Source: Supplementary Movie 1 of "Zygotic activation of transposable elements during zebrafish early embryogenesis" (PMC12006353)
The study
The authors use long-read RNA sequencing to catalogue transcripts in early zebrafish embryos, including transposable elements and previously unannotated genes. They make CRISPR-Cas9 mutants of two of these genes, zeat1 and zeat2, to study what they do.

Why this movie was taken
It is the wild-type reference for a companion movie of embryos from zeat1 mutant mothers. One-cell embryos were injected with H1m-GFP protein, a linker histone that labels chromatin (green), and WGA-Alexa 647, which labels the nuclear envelope (red). Embryos were dechorionated, mounted in methylcellulose at the 64- to 128-cell stages and imaged live on a Leica SP8 confocal at 26 °C. Single merged panel, probably a projection of several Z-slices (stated only for the related figure). Scale bar 15 µm. The supplement gives the span as 64-cell to 512-cell stage. The printed clock runs from 0:00:00 to 0:01:42, which seems too short for that span, so its time unit is unsure.

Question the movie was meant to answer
How do chromatin and the nuclear envelope look and change through the early cell cycles of a normal embryo?

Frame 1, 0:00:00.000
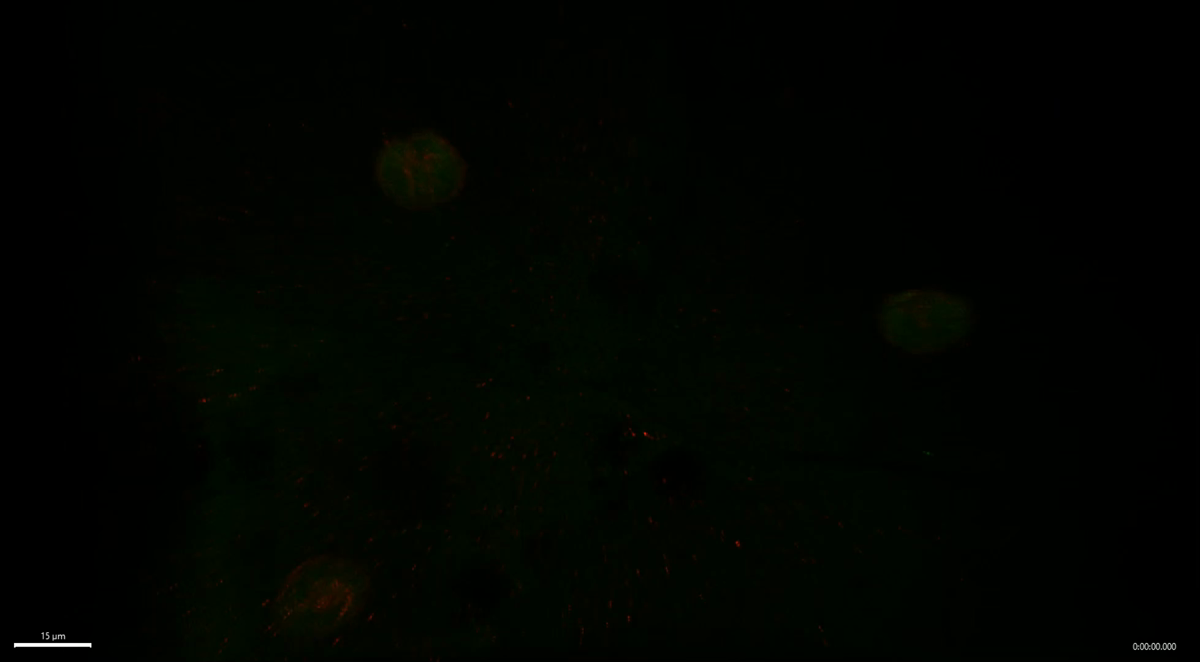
The blastomeres of this cleaving zebrafish embryo are living on maternal supplies. In wild-type embryos generally, they alternate rapidly between DNA replication and mitosis, about every 16 minutes near 28 °C (PMC4351100) and probably slightly longer at 26 °C, with almost no gap phases and little transcription. Each cycle, the chromosomes condense and the envelope is dismantled. After segregation, chromosomes acquire membrane individually or in small groups as karyomeres, which fuse into one nucleus. H1m-GFP follows the chromatin, while WGA binds sugar-modified nucleoporins and so marks the envelope. This movie sets the normal pattern against which embryos from zeat1 mutant mothers can be judged.

Three nuclei are visible now, about 85–130 µm apart as expected in large blastomeres, and all look interphase: H1m-GFP is diffuse within rounded to oval bodies roughly 18 µm long and 13–15 µm wide, with no condensed chromosomes. WGA gives a faint rim and also internal strands, strongest in the lower-left nucleus. These are probably envelope folds or remaining boundaries between fused karyomeres, though surface wrinkles flattened by projection could look the same. Scattered cytoplasmic WGA puncta may be nucleoporin-rich membrane stores (annulate lamellae) or glycoprotein-bearing vesicles; WGA cannot separate these. One frame cannot show whether the nuclei have just reassembled or are approaching mitosis.

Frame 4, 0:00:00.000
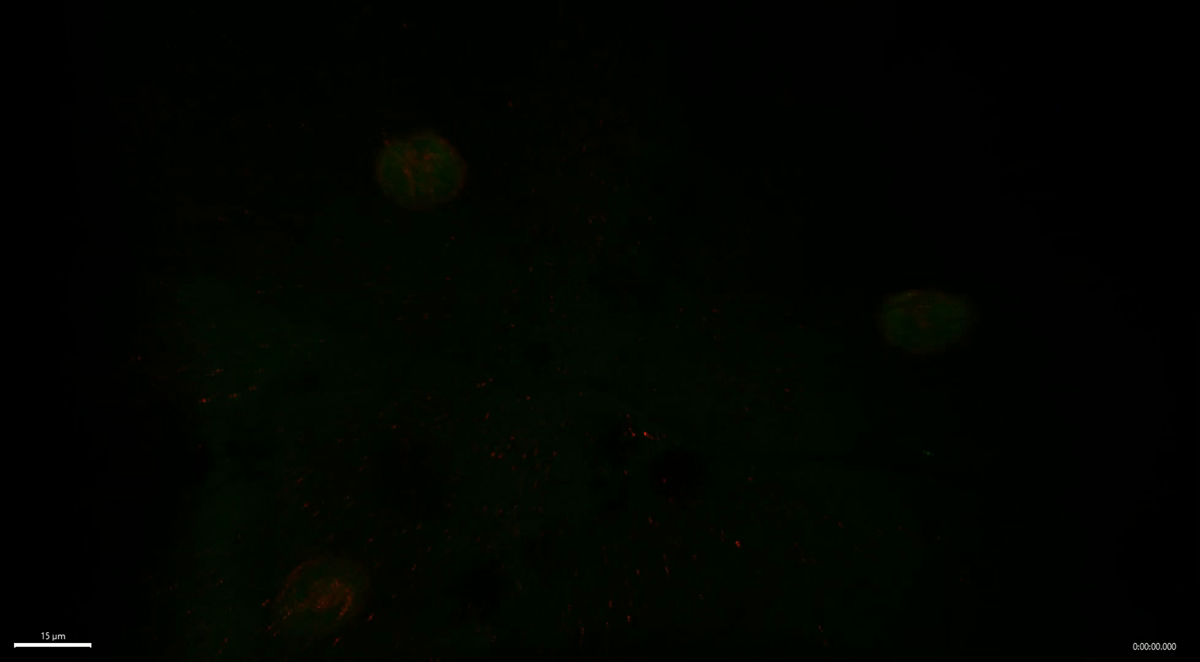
The three nuclei remain in the same interphase state: H1m-GFP stays diffuse, the WGA rims and internal strands keep their pattern, and even the cytoplasmic WGA puncta hold their positions. Because the printed clock also still reads zero, this is most likely the same time point shown again, so the stillness says nothing about how long interphase lasts or whether the puncta are anchored in the cytoplasm. In living blastomeres, small membrane stores or vesicles would normally be expected to shift at least slightly between separate time points. Whether these nuclei are still completing karyomere fusion or are already heading toward mitosis therefore remains open.

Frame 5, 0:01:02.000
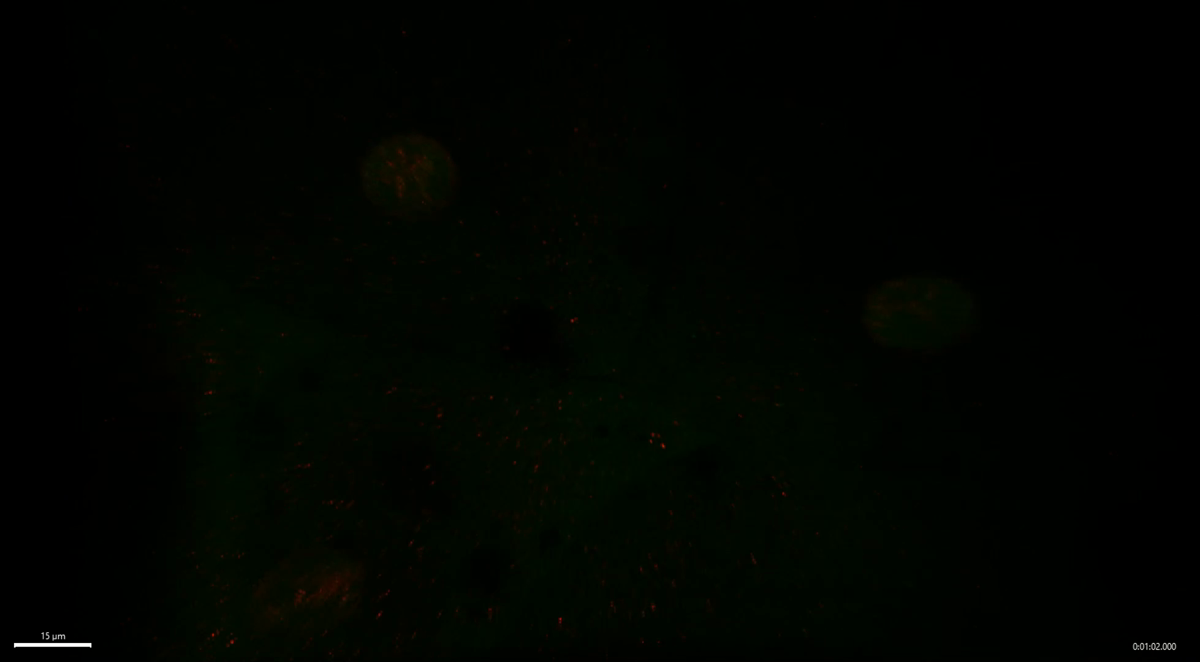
The blastomeres remain in interphase. The same three nuclei persist near their earlier positions, with diffuse H1m-GFP, no condensed chromosomes and no loss of the envelope. Sixty-two minutes should have brought several divisions and more nuclei, whereas these cells have changed little, so the clock's jump of 62 units cannot be taken as elapsed minutes and its unit stays unsure.

The right-hand nucleus has enlarged, from about 18 to 22 µm in length, while the upper one has barely changed. Growth of the right-hand nucleus fits rapid nuclear import and membrane addition, although a change in focus could contribute. Internal WGA strands have rearranged but persist, so the envelopes have not smoothed into simple spheres. Continued karyomere fusion and mobile envelope folds both remain possible.

The WGA puncta have now shifted relative to the nuclei, so these stores or vesicles are not fixed in place; flow, motor transport or whole-embryo drift could move them. A dark area excluding both markers has widened between the nuclei, probably a yolk inclusion or intercellular space entering the imaged depth.

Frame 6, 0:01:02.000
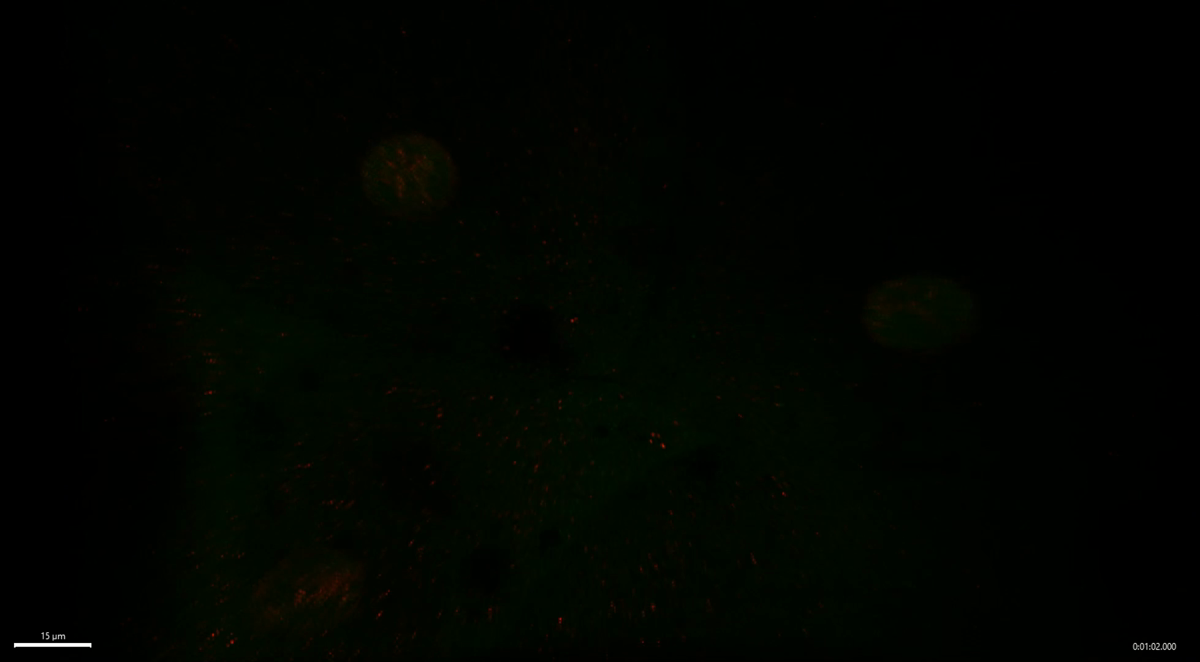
The blastomeres show no measurable progress: the three nuclei keep diffuse H1m-GFP and the same internal WGA strands, and the puncta coincide in both views. With the clock unchanged, this is almost certainly the same time point held on screen, so it says nothing about how long interphase lasts.

The held view also limits what can be read from the WGA-positive stores or vesicles. Many puncta lie in short rows of two to four, roughly horizontal along the left edge of the bright cytoplasm but more oblique or steep near the lower-left nucleus and toward the lower middle. These rows all point toward the centre of the view, the pattern expected when one particle is repeated through successive optical sections of a depth view drawn in perspective. Their directions therefore probably reflect depth rather than cytoplasmic flow or transport along microtubules. Real motion of these stores can be judged only by comparing separate time points.

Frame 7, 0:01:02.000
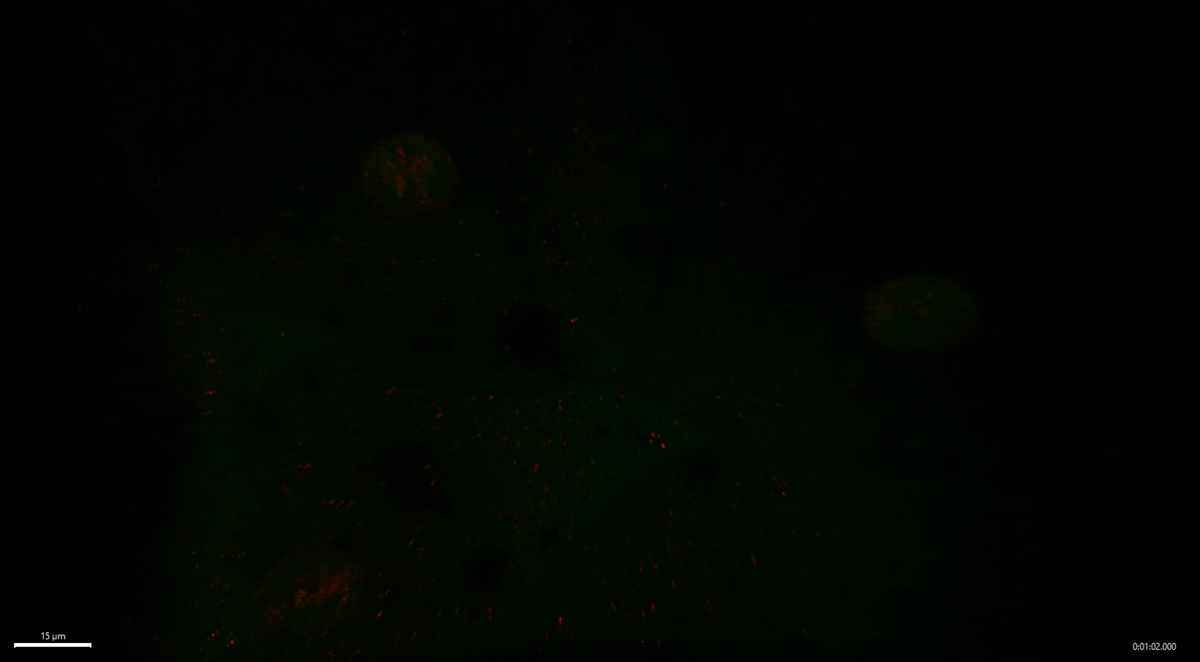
The blastomeres have not advanced: the clock is unchanged, and the nuclei and WGA puncta keep the same arrangement, so this is the same time point still held and adds nothing about cell-cycle timing.

It does show how H1m-GFP is shared between compartments. The injected linker histone is concentrated in the nuclei, but a substantial pool fills the cytoplasm, especially around the lower-left nucleus. Early blastomeres have large cytoplasm relative to their DNA, so this pool is probably histone not yet imported or bound to chromatin. The brighter cytoplasm has distinct edges, including an oblique one toward the lower middle, which may be blastomere borders, though differing cell depth could also produce them.

Several rounded areas lack both markers, and puncta are sparse within them. Their number makes yolk or other inclusions more likely for most, while gaps between cells remain possible for those near the apparent borders.

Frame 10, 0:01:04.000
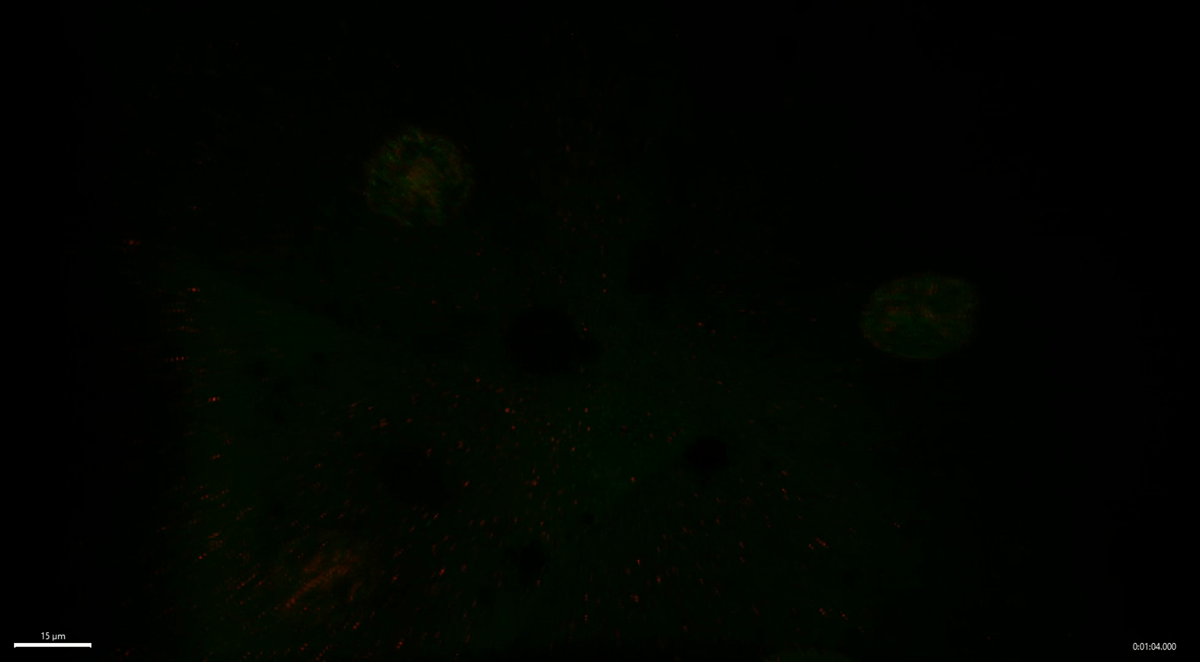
The blastomeres are now probably entering mitosis. In the upper and right-hand nuclei, previously diffuse H1m-GFP has resolved into bright strands and patches separated by darker gaps, as expected when condensin and mitotic kinases begin compacting chromosomes in prophase. Both have also swollen, by roughly a fifth in outline area, so import and membrane addition continue up to condensation. They stay rounded and sharply bounded, with patchy WGA at the rim and inside, so the envelope has not visibly dispersed. Sharper focus could exaggerate the texture, but the patchy chromatin in two separated nuclei favours condensation. The lower-left nucleus shows WGA streaks without clear chromatin strands; it may lag slightly or lie at a different depth.

That nucleus has shifted a few micrometres toward the upper one, and part of a probable fourth nucleus has entered at the lower edge, so embryo drift or cytoplasmic movement likely brought it into view.

The clock has advanced only two units. Two seconds is too short for this condensation, yet a few minutes would be plausible, so each unit is probably of the order of a minute.

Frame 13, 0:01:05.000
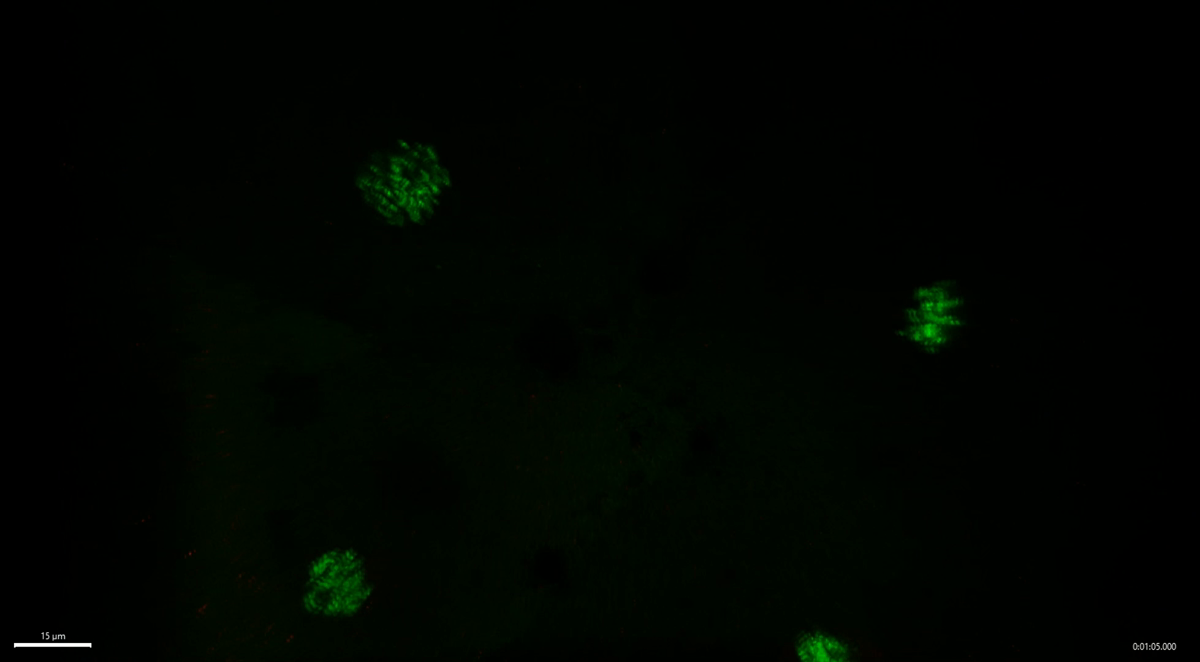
The blastomeres are now well into mitosis. Their H1m-GFP has sharpened from strands within smooth nuclei into short, bright rods in ragged groups, confirming the condensation suspected earlier; the depth view probably stretches the rods, so their shared slant need not be biological. The right-hand chromosomes have gathered from a body about 23 µm wide into a mass about 12 µm wide and 15 µm tall with protruding arms, probably as spindle microtubules draw them toward a metaphase plate. The upper and lower-left groups are disc-like; they may be in prometaphase or be plates seen face-on, so their apparent lag is uncertain. The probable fourth nucleus is also condensed, so these cells share nearly the same cycle phase.

No WGA rim surrounds the chromosomes, consistent with mitotic kinases dismantling pores and envelope. The cytoplasmic WGA puncta have also fallen roughly ninefold. In fly embryos, nucleoporin-rich annulate lamellae likewise disassemble in mitosis (PMC4967450), although lower detection or a depth change may contribute. Condensation concentrates H1m-GFP, but a gain or depth change may add to its large rise in brightness.

One second is far too short for this; one to two minutes per clock unit is plausible here.

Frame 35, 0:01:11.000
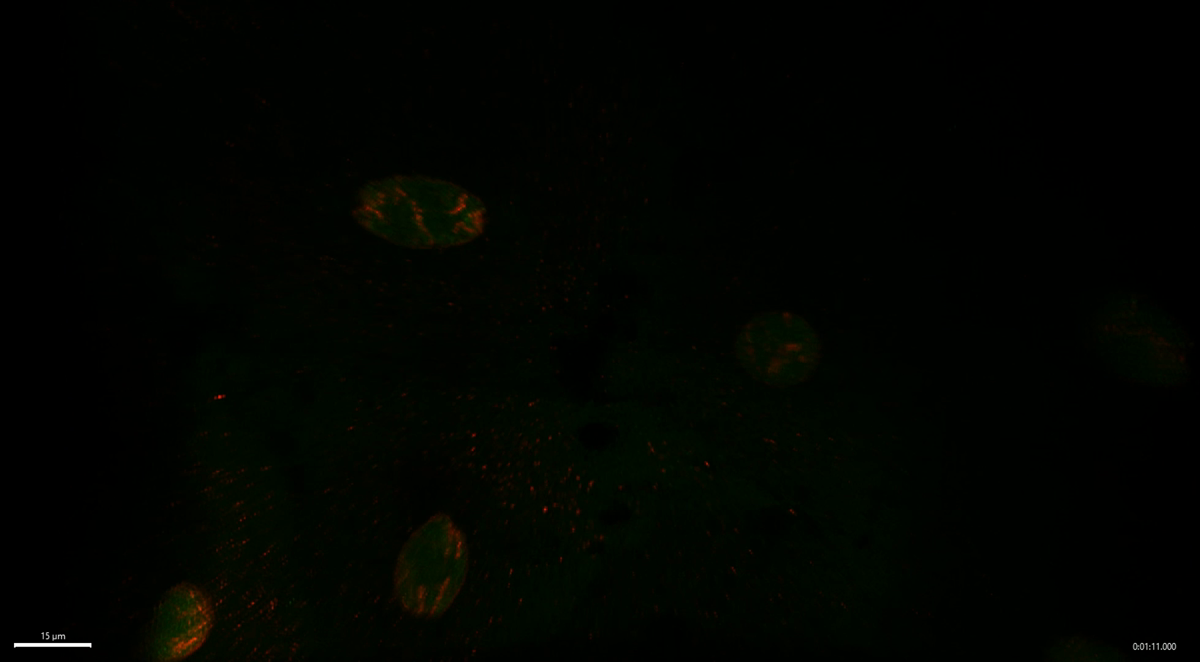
The blastomeres have finished mitosis and rebuilt interphase nuclei. The right-hand plate split into two H1m-GFP groups about 40 µm apart, which moved apart quickly and then slowed, reaching roughly 70 µm as anaphase spindle forces and then probably growing asters carried them into future daughter cells. The upper and lower-left groups each remained single in view; their sisters probably lie at another depth, supporting the earlier face-on reading.

WGA appeared among still-rod-like chromosomes at late segregation, then outlined lumpy, lobed bodies that became smooth nuclei. This fits karyomeres fusing, and strengthens the idea that internal WGA strands are leftover karyomere membranes, although folds remain possible. H1m-GFP became dim and diffuse as chromatin decondensed. Import and added membrane probably enlarged the nuclei; the upper one is now an oval about 27 µm long but only 14–15 µm wide, perhaps stretched by microtubules pulling from opposite centrosomes.

Cytoplasmic WGA puncta returned alongside the envelopes and rose through interphase to more than before mitosis, consistent with cell-cycle-regulated nucleoporin stores, though depth could contribute. Another nucleus entered at lower left; its parentage is unclear.

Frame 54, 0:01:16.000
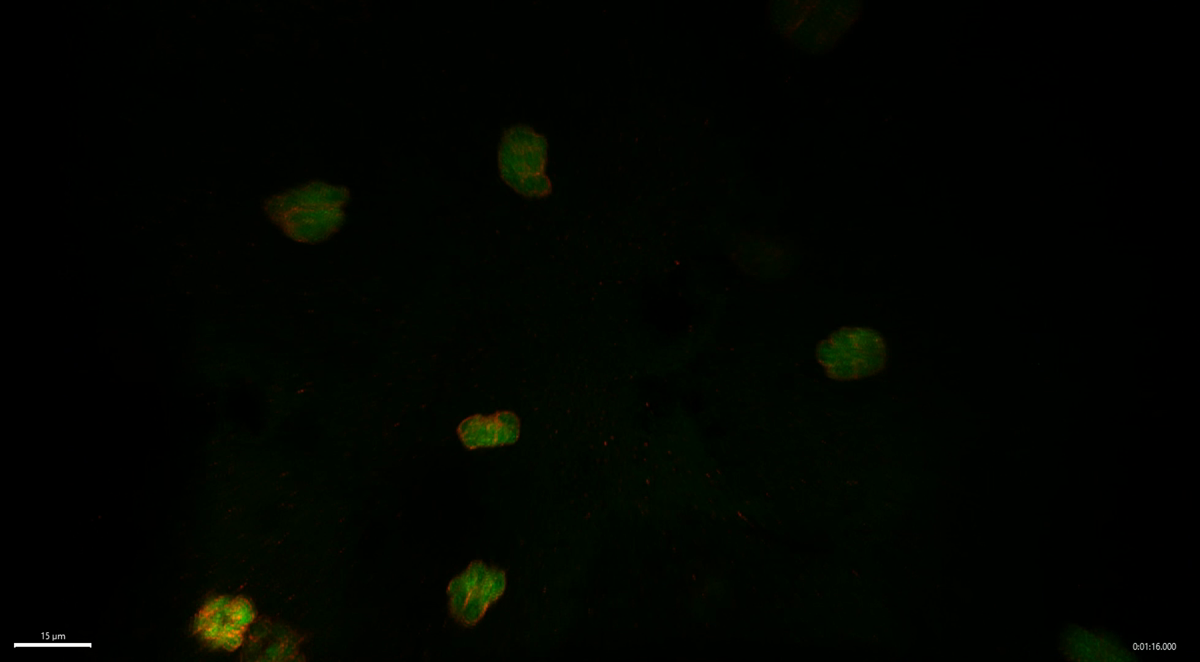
The blastomeres have completed another mitosis and are rebuilding nuclei, now with visible staggering. The upper nucleus condensed and reached metaphase first; the lower one followed, while the right-hand chromosomes were still gathering. Both oval nuclei divided along their long axes, giving H1m-GFP sister groups now about 43 and 31 µm apart. This supports centrosomes at opposite ends having stretched them before mitosis. A faint chromatin fragment briefly lay between the upper sisters and is no longer visible. Beside the right-hand chromosomes a dimmer group appeared about 19 µm away, and both are now WGA-rimmed bodies about 25 µm apart, so it is probably the sister on a spindle tilted through the depth.

WGA returned to the chromosome edges while they were still rod-like. It now outlines lobed nuclei with internal partitions, as expected for fusing karyomeres. However, the parent nuclei kept WGA strands until condensation, so fusion may stay incomplete through interphase, or folds may replace the partitions. The cytoplasmic puncta again almost vanished during mitosis and are only partly restored, strengthening the case for cell-cycle regulation.

The two metaphases fall about seven to eight clock units apart; against the known cycle of about 16 minutes (PMC4351100), each unit is nearer two minutes than one.

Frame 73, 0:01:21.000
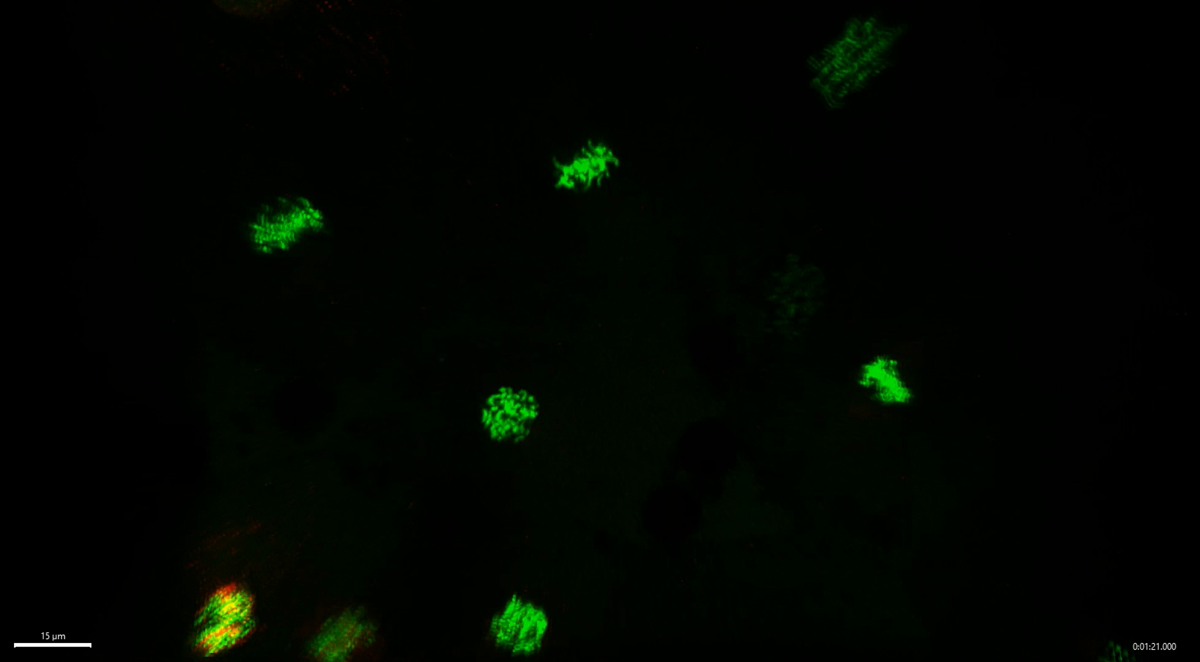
The blastomeres have run through a whole interphase and are in mitosis again. Their lobed nuclei first rounded into smooth bodies, as expected when karyomere outer surfaces merge, then swelled with import and membrane supply; the central one grew from about 11 to 16 µm across. WGA strands inside broke into shorter, brighter pieces but never cleared. Smoothing of the outline therefore precedes removal of internal membrane, which favours leftover karyomere partitions, although infoldings remain possible.

The upper nucleus condensed first, with WGA still among its chromosomes while its neighbours kept their rims. The others followed quickly, as if a mitotic kinase wave reached them slightly later. The upper chromosomes now form a plate across the former nuclear long axis, so spindle and nuclear elongation probably share the same centrosome axis. The central disc is likely a plate seen end-on. The lower-left group retains WGA, suggesting later envelope breakdown or simply stronger signal there.

Puncta returned in interphase and mostly vanished again, and metaphases recur about every eight clock units, so the cycle has not obviously lengthened.

